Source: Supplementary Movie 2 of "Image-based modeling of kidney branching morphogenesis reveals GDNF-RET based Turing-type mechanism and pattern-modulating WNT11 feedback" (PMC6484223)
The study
The authors culture mouse embryonic kidneys, film the epithelium of the ureteric bud, extract its outline and displacement between time points, and compare the measured growth with computer models of ligand-receptor signalling. In the kidney, the ligands GDNF and FGF10 are made in the mesenchyme and their receptors are in the epithelium.

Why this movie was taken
It is the raw time-lapse of a mutant kidney lacking Fgf10 (Fgf10-/-, called FF), used with wild type and another mutant to test the models. Kidneys were dissected at E11.5 and cultured on filters. Single panel, greyscale fluorescence; the bright tissue is the ureteric bud epithelium. The wild-type kidney carried Hoxb7/myrVenus; the reporter in this mutant is not stated separately. The surrounding mesenchyme is not visible. Imaging was once per hour according to the paper; no clock is printed. Scale bar 200 µm. Epifluorescence or confocal microscope, not specified for this movie.

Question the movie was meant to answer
How does the shape of the ureteric bud epithelium change over time in culture without Fgf10, and where does its border move?

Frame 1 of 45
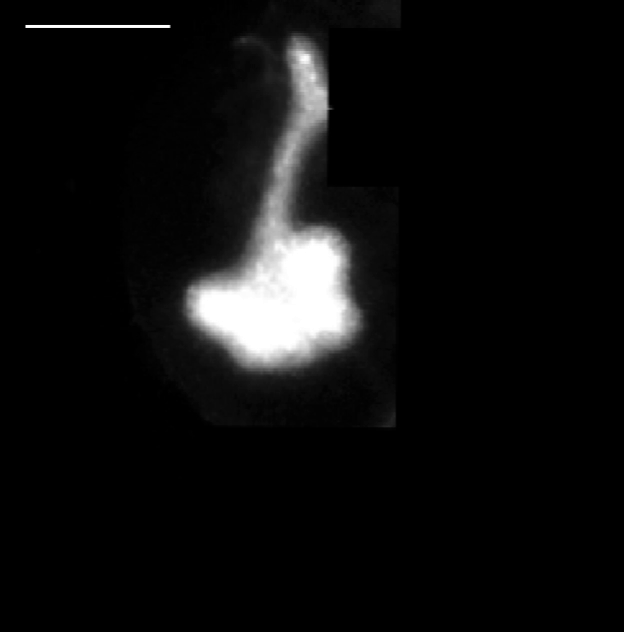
The ureteric bud is an epithelial tube that grows out of the nephric duct into the metanephric mesenchyme, where its tips branch to build the collecting duct tree while its stalk becomes the ureter. From other work, mesenchymal GDNF acts on the epithelial receptor RET with its co-receptor GFRα1, and FGF10 acts mainly on FGFR2. Both feed ERK and PI3K signalling, which supports tip proliferation and cell rearrangement, and RET signalling also raises epithelial Wnt11, which sustains Gdnf in the mesenchyme. Because the pathways overlap, Fgf10-null kidneys still branch, though they are smaller. This culture asks where the epithelial border advances when GDNF must act without FGF10.

Here the bud has already invaded and begun branching: a slender stalk, roughly 40 µm wide, leads into a swollen head about 250 µm across. The head has one blunt lobe on one side, and on the other a rounded lobe beside the stalk and a smaller distal bulge, so initiation did not require FGF10. These lobes are probably the young ampullae from which growth will continue. The head's stronger signal probably reflects thicker epithelium, perhaps with higher reporter expression, but saturation hides its lumen and cells. The mesenchyme supplying GDNF is unlabelled.

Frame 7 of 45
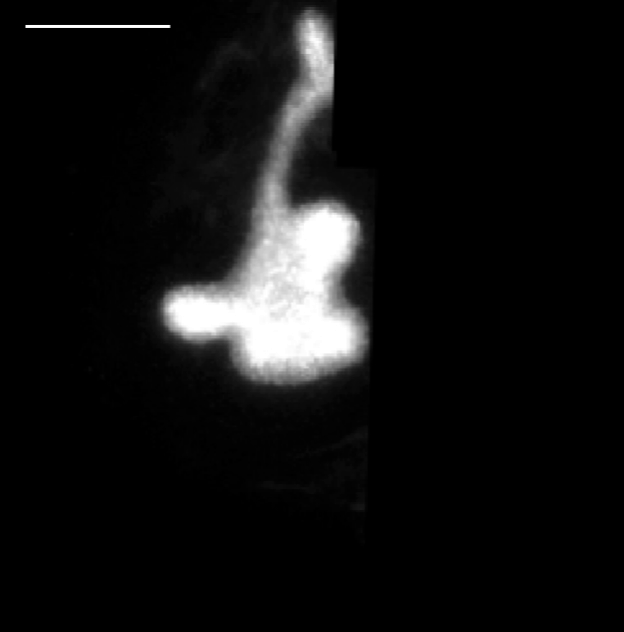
Over about six hours the swollen head resolves into three tips joined by a trunk, so without FGF10 the ureteric epithelium still separates and extends branches. The lateral lobe pushes outward by about 35 µm and gains a neck behind a rounded ampulla, while the lobe beside the stalk rounds up as the cleft below it deepens. The distal bulge first stands out, then blends with the distal edge into one broad, blunt ampulla, which may be widening before it splits.

The head lengthens by about 50 µm along the stalk axis, whereas the stalk itself mostly shifts with the tissue, so extension is concentrated in the head. Its centre becomes dimmer than the tips, perhaps because epithelium there is starting to thin into trunk. The stalk dims by about a fifth too, however, and the display seems to be rescaled in every frame, so shape is the firmer evidence here. In mosaic kidneys with working FGF10, RET signalling mainly moves cells into new tips and has little effect on their division (PMC4760680), so GDNF–RET is probably driving rearrangement here. The outline alone cannot separate that from flattening on the filter.

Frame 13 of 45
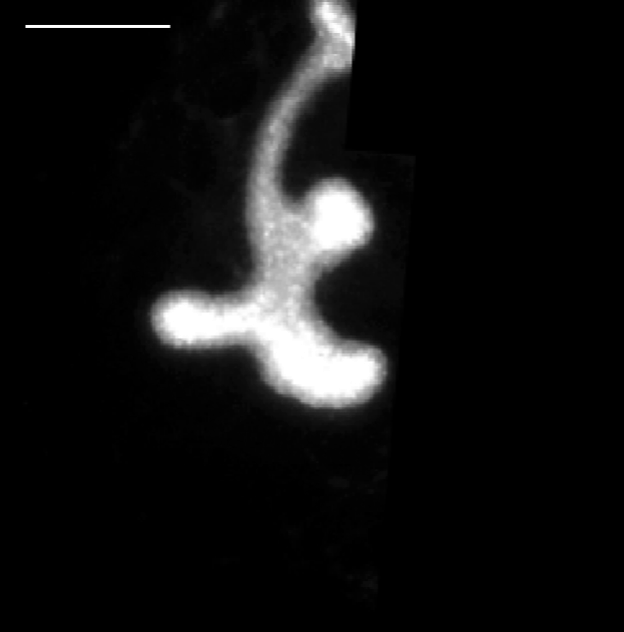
Over these six hours the ureteric epithelium turns its swollen head into tubes: the trunk narrows from roughly 130 to 80 µm as it lengthens, and the outer borders of the proximal and distal ampullae move about 65 µm further apart. The cleft between them deepens steadily, and the trunk's opposite border also draws inward, so tissue is being redistributed as well as added at tips. In cultured wild-type buds, trunks thin as cells exchange neighbours through rosettes and intercalate across the tube (PMC12710801, a preprint), probably the process here too, although lumen shrinkage could contribute. The trunk now dims while the stalk does not, so this is a local change, and because flattening alone should widen the trunk, its narrowing argues against that as the main cause.

The lateral branch lengthens from about 110 to 150 µm, whereas the proximal ampulla stays rounded. The distal ampulla has not split as I suggested; it has extended asymmetrically into a single bent branch, perhaps toward a richer GDNF supply. Branch elongation therefore continues without FGF10, with no new tip yet.

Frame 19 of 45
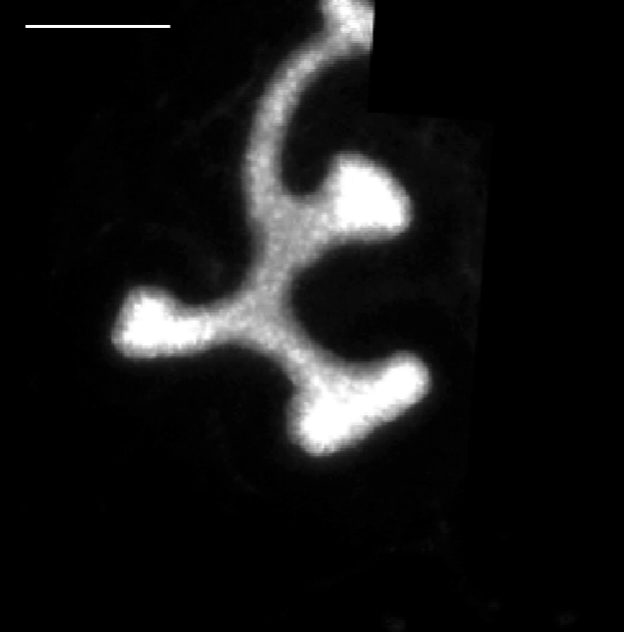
The ureteric epithelium enters a new round of branching without FGF10, and all three ampullae change together. The distal one leads: its outer bend sharpens into a corner about halfway through, then pushes out as a second tip opposite the existing arm, making an unequal T roughly 200 µm across. The split I withdrew in the last note was therefore delayed, not absent.

The proximal ampulla broadens from about 95 to 135 µm and flattens at its leading face, while the lateral tip advances about 50 µm and squares off. Both are probably preparing to bifurcate, though neither has a cleft yet. RET signalling may be concentrating at the corners while the face between them slows, as ligand–receptor models propose, but the movie does not show signalling.

Behind the tips, the trunk narrows further, to about 50 µm, and the distal ampulla gains a dimmer neck, so former tip epithelium is probably remodelling into tube. Its separation from the proximal branch widens as the tree extends.

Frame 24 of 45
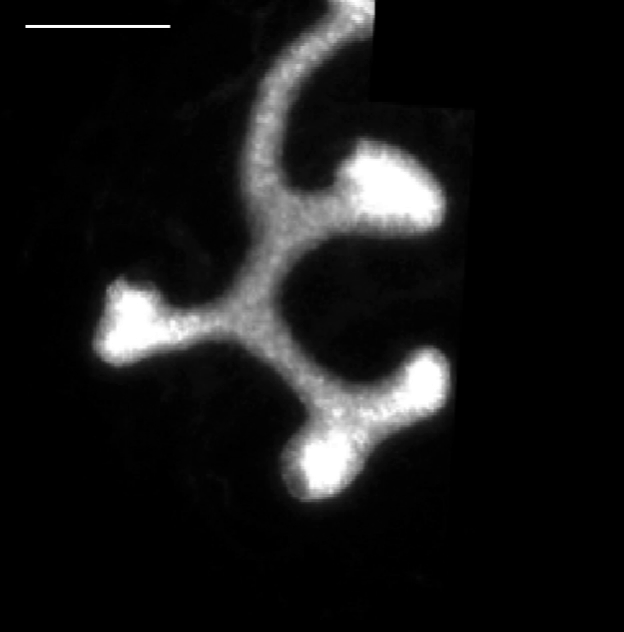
The ureteric epithelium completes its distal bifurcation without FGF10 over these five hours, turning the bright T into two ampullae joined by dimmer tube. The younger daughter tip advances about 65 µm and rounds up, while the older arm gains only about 30 µm, so the initially unequal pair becomes more alike. The dimming spreads from the fork toward both tips, as expected if cells left behind are losing tip character and thinning into trunk, though the movie carries no marker of cell fate.

The lateral ampulla follows: its leading face widens from about 100 to 125 µm, its corners sharpen and its neck narrows, which supports the earlier reading that it is preparing to split. The proximal ampulla elongates across its branch to about 165 µm and moves outward, but still has no cleft. GDNF–RET signalling is probably sustaining this growth, perhaps with other FGFs, but each tip is bifurcating on its own schedule.

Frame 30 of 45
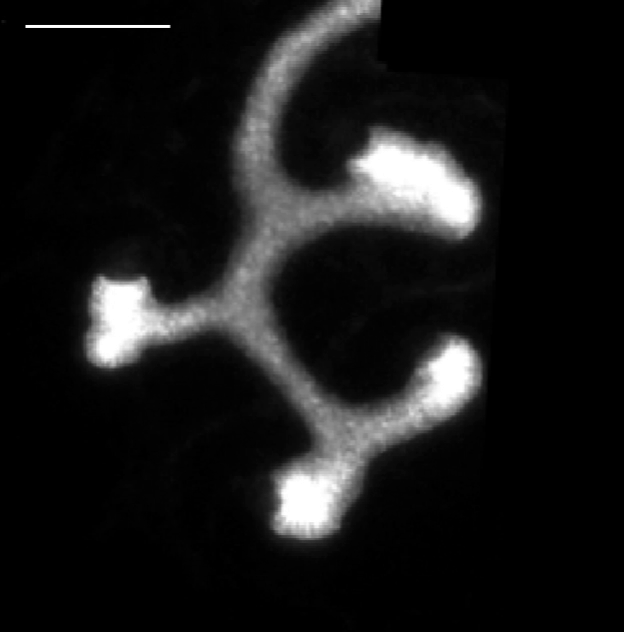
The ureteric epithelium carries its second round of branching into the lateral and proximal tips over these six hours, still without FGF10. The lateral ampulla is dividing: its face stays about 125 µm across, but one corner fills out into a blunt, square lobe and a shallow notch on the outer face separates it from a rounder lobe. Cells are therefore probably being redistributed into two daughter tips before either extends far.

The proximal ampulla stretches across its branch from about 165 to 200 µm and its bright zone shifts outward, leaving dimmer epithelium behind. This fits two growth centres moving apart, but it has no clear cleft yet.

Distally, both daughter tips advance about 45–55 µm, so their growth is now nearly matched. The younger one squares off, perhaps preparing to branch again, while the older remains rounded. The tube leading to this fork lengthens by about 40 µm, to about 220 µm, and slims from about 40 to 30 µm, so remodelling continues behind the tips, probably through intercalation.

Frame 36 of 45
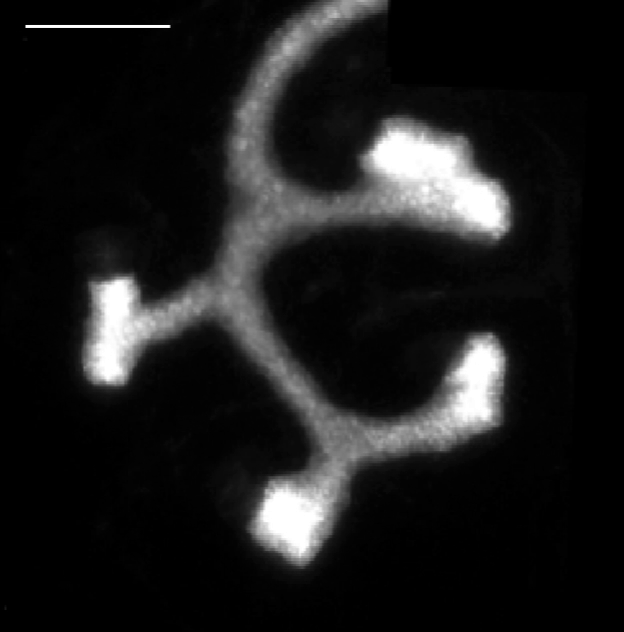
The ureteric epithelium now has all four ampullae in their next branching step without FGF10, and much of their growth runs across the tips rather than straight ahead. The lateral ampulla stretches from about 125 to 150 µm while slimming, making a T. The notch I read as a division smooths away, so its daughters are probably separating at opposite ends without a persistent cleft.

The proximal ampulla widens to about 225 µm, and the cleft missing until now appears as a step in its outer face between two lobes. The older distal arm repeats the earlier distal pattern: its outer bend gradually sharpens into a corner, probably a new tip forming opposite the existing one. Its younger sister advances about 40 µm with two pronounced leading corners, and its neck narrows.

Ligand–receptor models can produce such splitting if signalling moves to the corners, but GDNF–RET activity is not visible here. The main stalk keeps its width, but the tube leading to the distal fork still lengthens from about 220 to 245 µm, so extension is not confined to the tips.

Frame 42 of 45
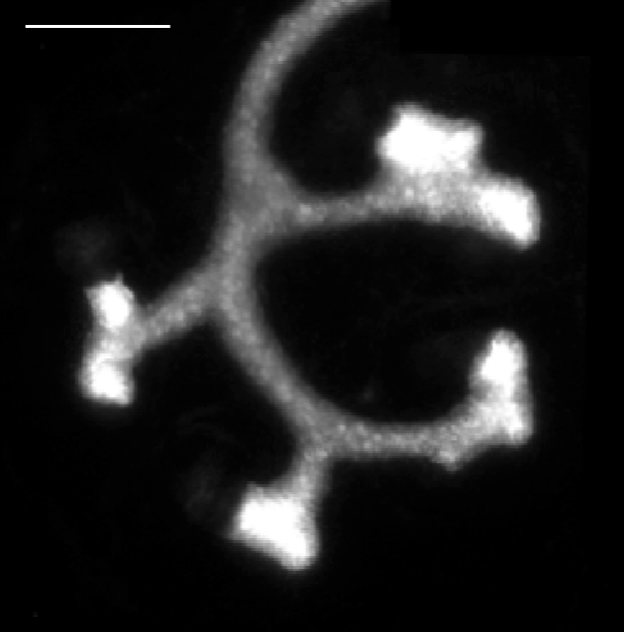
The ureteric epithelium turns its widened ampullae into separate daughter tips over these six hours, still without FGF10. The lateral T lengthens from about 150 to 175 µm, and its middle gradually dims and pinches into a waist between two bright ends. A cleft therefore does form, later than the last note implied.

The proximal ampulla likewise resolves into two bright tips joined by dimmer epithelium. The tip nearer the stalk already has two corners, perhaps the start of another division. The older distal arm extends its new corner as its middle dims, while the younger ampulla widens from roughly 95 to 125 µm above a slimmer neck. The tube leading to their fork stops lengthening at about 250 µm, and from about frame 40 the fork slips back toward the trunk. The younger neck therefore seems to draw out as the fork withdraws, since that ampulla's face hardly advances.

This repeated order, widening first and central dimming later, suggests that cells between the daughters lose tip character and thin into tube, probably as GDNF–RET signalling becomes confined to the ends. A small bump of about 20 µm also forms on the older arm's neck early in the interval and persists, either a tentative side bud or a local distortion.

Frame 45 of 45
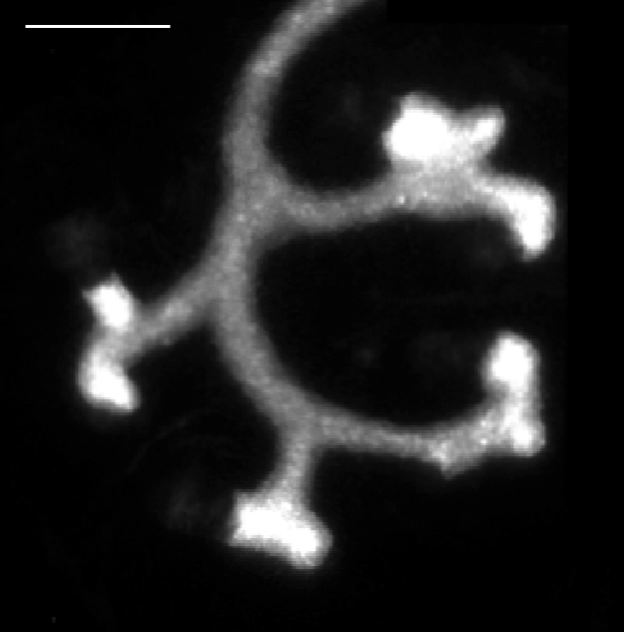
The ureteric epithelium begins a third round of branching without FGF10 over these three hours. In the proximal branch, the tip nearer the stalk splits unequally: a notch deepens between its two corners, leaving a large rounded lobe and a slender one, which confirms the division suspected earlier. Its sister narrows and lengthens into a hook, still about 100 µm from the nearest distal tip. Probably one lobe captured more cells or signal than the other.

Elsewhere the previous round is finishing. The middles of the lateral T and older distal arm thin and dim, isolating their bright ends, and the younger ampulla stretches from about 125 to 145 µm into a slimmer T. The bump on the older arm's neck stays small and dim, so it has not become a growing tip.

The distal fork keeps withdrawing, by about 30 µm. The tube leading to it shortens from about 240 to 215 µm and bows, while the older arm lengthens between the fork and the bump. This resembles node retraction, though bending may contribute.

From three initial tips the tree now has about nine, two of them nascent. Repeated splitting therefore does not require FGF10, and GDNF–RET probably sustains it, perhaps with other factors. This movie alone cannot show whether branching is slower than wild type.

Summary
The ureteric bud epithelium builds the collecting duct tree by growing at its tips, while cells left behind become tube. From other work, mesenchymal GDNF acting through epithelial RET drives this, with FGF10 as a partly overlapping input; Fgf10-null kidneys branch less and end up small (PMC2797609). Assuming hourly frames, this Fgf10-null bud entered culture as a lobed head on a slender stalk. By about 12 h (frame 13) the head had resolved into three branches as the trunk narrowed. The distal tip began bifurcating at about 18 h (frame 19) and had two ampullae by about 23 h (frame 24). The lateral and proximal ampullae then widened, becoming a T and a two-lobed tip by about 35 h (frame 36). Their middles dimmed relative to their ends and thinned by about 41 h (frame 42), probably as cells there lost tip character. By about 44 h (frame 45) there were roughly nine tips, two of them nascent, one proximal daughter was dividing again, and the distal fork had slipped back toward the trunk. Repeated branching therefore does not require FGF10. GDNF probably sustains it, perhaps with other factors; no signalling was imaged.

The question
The epithelium changes from a compact head into a tree by repeated extension, widening and splitting of its ampullae. Its border moves outward mainly at the tips, first across an ampulla's face and later at the daughter ends. It moves inward along the narrowing trunk (frames 1–24), beside necks and in the waists between daughters (frames 36–45). Tubes also move bodily, most clearly at the distal fork (frames 40–45), so border movement there need not mean growth. The movie answers the shape question clearly (frames 1, 13, 24, 36 and 45). It answers border movement partly: drift and bending add to local growth, and a flat outline misses growth in depth. Brightness seems rescaled in every frame, so dimming means only relative to the tips. The scale bar in the paper's displacement movie of this kidney makes it about 1.4 times smaller, so proportions are safer than the absolute sizes given here. In the companion wild-type movie the two ampullae each became three-lobed by about frames 13–19, whereas here the later splits are two-way; with one kidney of each kind this cannot be assigned to FGF10. The movie also cannot show which signalling model is correct.

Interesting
The distal fork moves back along the tree. The tube leading to it grows from about 150 µm at frame 19 to 250 µm at frame 38, then shortens to about 215 µm by frame 45. Meanwhile the older arm lengthens between the fork and the bump on its neck, and the fork's arms close toward each other. The proximal and lateral junctions stay about 130–140 µm apart, so the whole tree is not shrinking. This resembles node retraction, which in other cultures first appeared, weakly, after about 2.5 days (PMC4299504), but the tube also bends. I am moderately sure; tracking mosaic-labelled cells through the fork would test it.

The main stalk broadens from about 40 µm at frame 13 to nearly 60 µm at frame 45. The wild-type stalk widens too, so this is probably ordinary maturation rather than an effect of losing FGF10. Lumen widening, proliferation or flattening could explain it. I am fairly sure of the change, not its cause; confocal sections and EdU labelling would separate these.

The outer proximal and older distal tips curve toward each other, and the gap between them closes from about 160 µm at frame 23 to 105 µm at frame 45. Other kidney cultures show tips slowing as they near neighbours through BMP7 (PMC4448276), but these tips were still converging, so avoidance is not shown here. Longer filming with and without BMP7 blocked would show whether they stop short.

